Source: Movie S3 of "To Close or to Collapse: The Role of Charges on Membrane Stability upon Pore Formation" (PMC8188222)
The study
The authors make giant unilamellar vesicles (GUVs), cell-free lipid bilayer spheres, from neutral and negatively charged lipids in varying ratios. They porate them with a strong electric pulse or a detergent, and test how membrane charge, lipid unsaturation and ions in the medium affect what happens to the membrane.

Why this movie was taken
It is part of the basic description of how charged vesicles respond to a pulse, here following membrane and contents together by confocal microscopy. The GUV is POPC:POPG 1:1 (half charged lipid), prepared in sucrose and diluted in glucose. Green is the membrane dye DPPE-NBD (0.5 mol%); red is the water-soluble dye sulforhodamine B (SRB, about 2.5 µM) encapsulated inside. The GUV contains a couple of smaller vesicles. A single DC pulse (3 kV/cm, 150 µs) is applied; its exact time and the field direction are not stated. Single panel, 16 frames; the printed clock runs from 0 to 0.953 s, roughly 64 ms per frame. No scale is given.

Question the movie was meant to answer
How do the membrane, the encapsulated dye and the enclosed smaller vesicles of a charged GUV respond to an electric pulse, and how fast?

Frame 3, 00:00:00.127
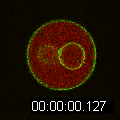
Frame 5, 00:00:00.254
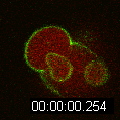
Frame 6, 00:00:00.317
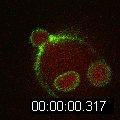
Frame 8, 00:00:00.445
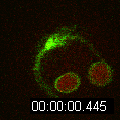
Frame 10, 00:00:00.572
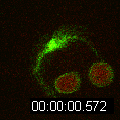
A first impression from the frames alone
The last bud seems to be reeled back into its own mouth rather than consumed by a rim moving on to its far pole. Frames: the bud at 0.317 s lies on the far side of its two cusps and reaches, by eye, slightly beyond the original outline. At 0.381 s its position is nearly empty and the dense lipid clump sits about where the mouth was. A rim that kept receding while shedding lipid should have left its last debris where the bud's pole had been. Inference: the bud's membrane was pulled into the rim, which was held by the wake. The wake would then be a connected structure able to bear load, not loose fragments. The notes say the opening consumed the bud but do not explain where the lipid ended up. Exit of the bud from the section remains possible.

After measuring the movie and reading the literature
Last bud partly shrinks back toward its mouth
In three filmed electric-pulse bursts of charged lipid bubbles, the last bulge ends as debris short of its far tip; in the two filmed fast enough, the tip and the opening's edge moved toward each other.

What could not be tested comes first. Nothing was recorded between 0.317 and 0.381 s, there is no z-stack, and no force or flow was measured. How this particular bud vanished is therefore inferred.

The observation itself is real. In frame 6 the bud's pole lies 36.1 px from the original centre, 1.8 px beyond the old outline. In frame 7 that place is empty and the lipid clump peaks at 16.4 px, about 20 px short of the pole and at or just inside the mouth (18.2-20.9 px). Inner vesicles moved less than 1 px.

Several measurements limit the proposed reading. The pole had not retreated between frames 5 and 6. The clump sits on a rim spot already bright in frame 6, so some of it was there before. Lipid gained near the mouth, about 15.8k, exceeds that lost from the bud, about 10.0k, with saturation.

Two other electroporation bursts were filmed faster, and in 2 of 2 the pole and rim approach each other. In Movie 1 the pole first moves outward, then returns 6-8 px by frame 72; this holds for 12 of 12 column and threshold choices. The mouth meanwhile advances 15-20 px, depending on method, so the rim does more. Debris then stays at 163-164 px with no rebound. In Movie 2's last phase the pole moves 15-19 px and the mouth 6-8 px on six rows, in an oblique view. "Reeled in rather than consumed by the rim" is therefore wrong as an either/or where it can be checked.

The best reading is two-way collapse: a leaking cap shrinks in radius while its rim turns membrane into tubules. A mouth-side plume in Movie 1 fits outflow. In 3 of 3 bursts final debris lies short of the furthest pole position. The main movie may be a pole-dominated version.

The load-bearing wake is untested. The wake contracts as a body after the bud is gone, which fits connected tubules, but drag or free leakage would also do. Two detergent bursts show no pole retreat, yet form no comparable bud.

The source paper prints this burst in Figure S1B and others in S1A and Figure 1B, C, and describes rim tubulation; the passages read do not analyse the end stage. Malik et al. (PMC11481189) already report tubules merging into one cluster and model shrinking radius with leakage. What is left is a small kinematic detail, seen in few vesicles.

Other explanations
1. Reeling-in only, rim held by a connected load-bearing wake (about 15% for Movie 3). For: clump at the mouth; wake contracting as a body after frame 7; Movie 2's pole moves more than its mouth. Against: Movie 1's rim moves more than its pole; Movie 3's pole had not retreated by frame 6; drag alone could hold a rim.
2. Rim runs to the pole, debris recoils (about 8%). For: inward creep after frame 7. Against: creep is about 5 px in 0.57 s, whereas about 20 px within 63 ms is needed; no rebound in Movie 1 (1 of 1 movies where this could be measured). Not excluded in Movie 3 itself.
3. Bud pinched off and left the section (about 7%). For: a single confocal plane; the lipid budget does not close. Against: prompt lipid gain at the mouth; no detached bud recognised in Movies 1 and 2 (the small sphere late in Movie 2 is an unrelated vesicle by its caption). No z-stack, so not excluded.
4. Drift, bleaching or repeated frames: rejected for drift by inner vesicles and for bleaching by undiminished green total; no repeated frames in Movies 1 and 2.

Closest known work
Nearest opened: PMC11481189 (passages), Malik et al. 2024, light-oxidised vesicle explosion. Same: tubules sprout from the retracting rim and merge into one large lipid cluster, collapse in about 100 ms; vesicle radius shrinks as contents leak while the pore angle grows. Different: oxidation, not a pulse. Left as new: only the late outward-then-inward pole path (1 of 1 movie showing it, Movie 1) and the differing rim and pole shares (2 movies); I did not find these in the passages read.
PMC8188222 (opened): source paper, same data, end-stage geometry not analysed in passages read.
PMC10919074 (opened, passages): bursting of charged asymmetric vesicles; no end-stage geometry in passages read.
Riske, Knorr and Dimova 2009 (cited) was not opened and may show similar sequences.

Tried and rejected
Red dye as a tracer of emptying direction: uninformative. Lipid mass balance: does not close; gain exceeds loss, total green rises 111k to 116k. Movie 1 mouth from halo ends depends on threshold: frame 65 gives 130.5 px at +12 and 144.0 at +18; the script stopped with an error at +30, and the circle-fit method gives 148.8, so rim shares are ranges. Movie 1 circle fits after frame 70 were unstable. My first report gave 74% for Movie 2's pole share from one row; six rows give about 68-73%. Detergent outlines stay or move outward (149-158, 148-151, 119-149 px) but lack a comparable final bud.

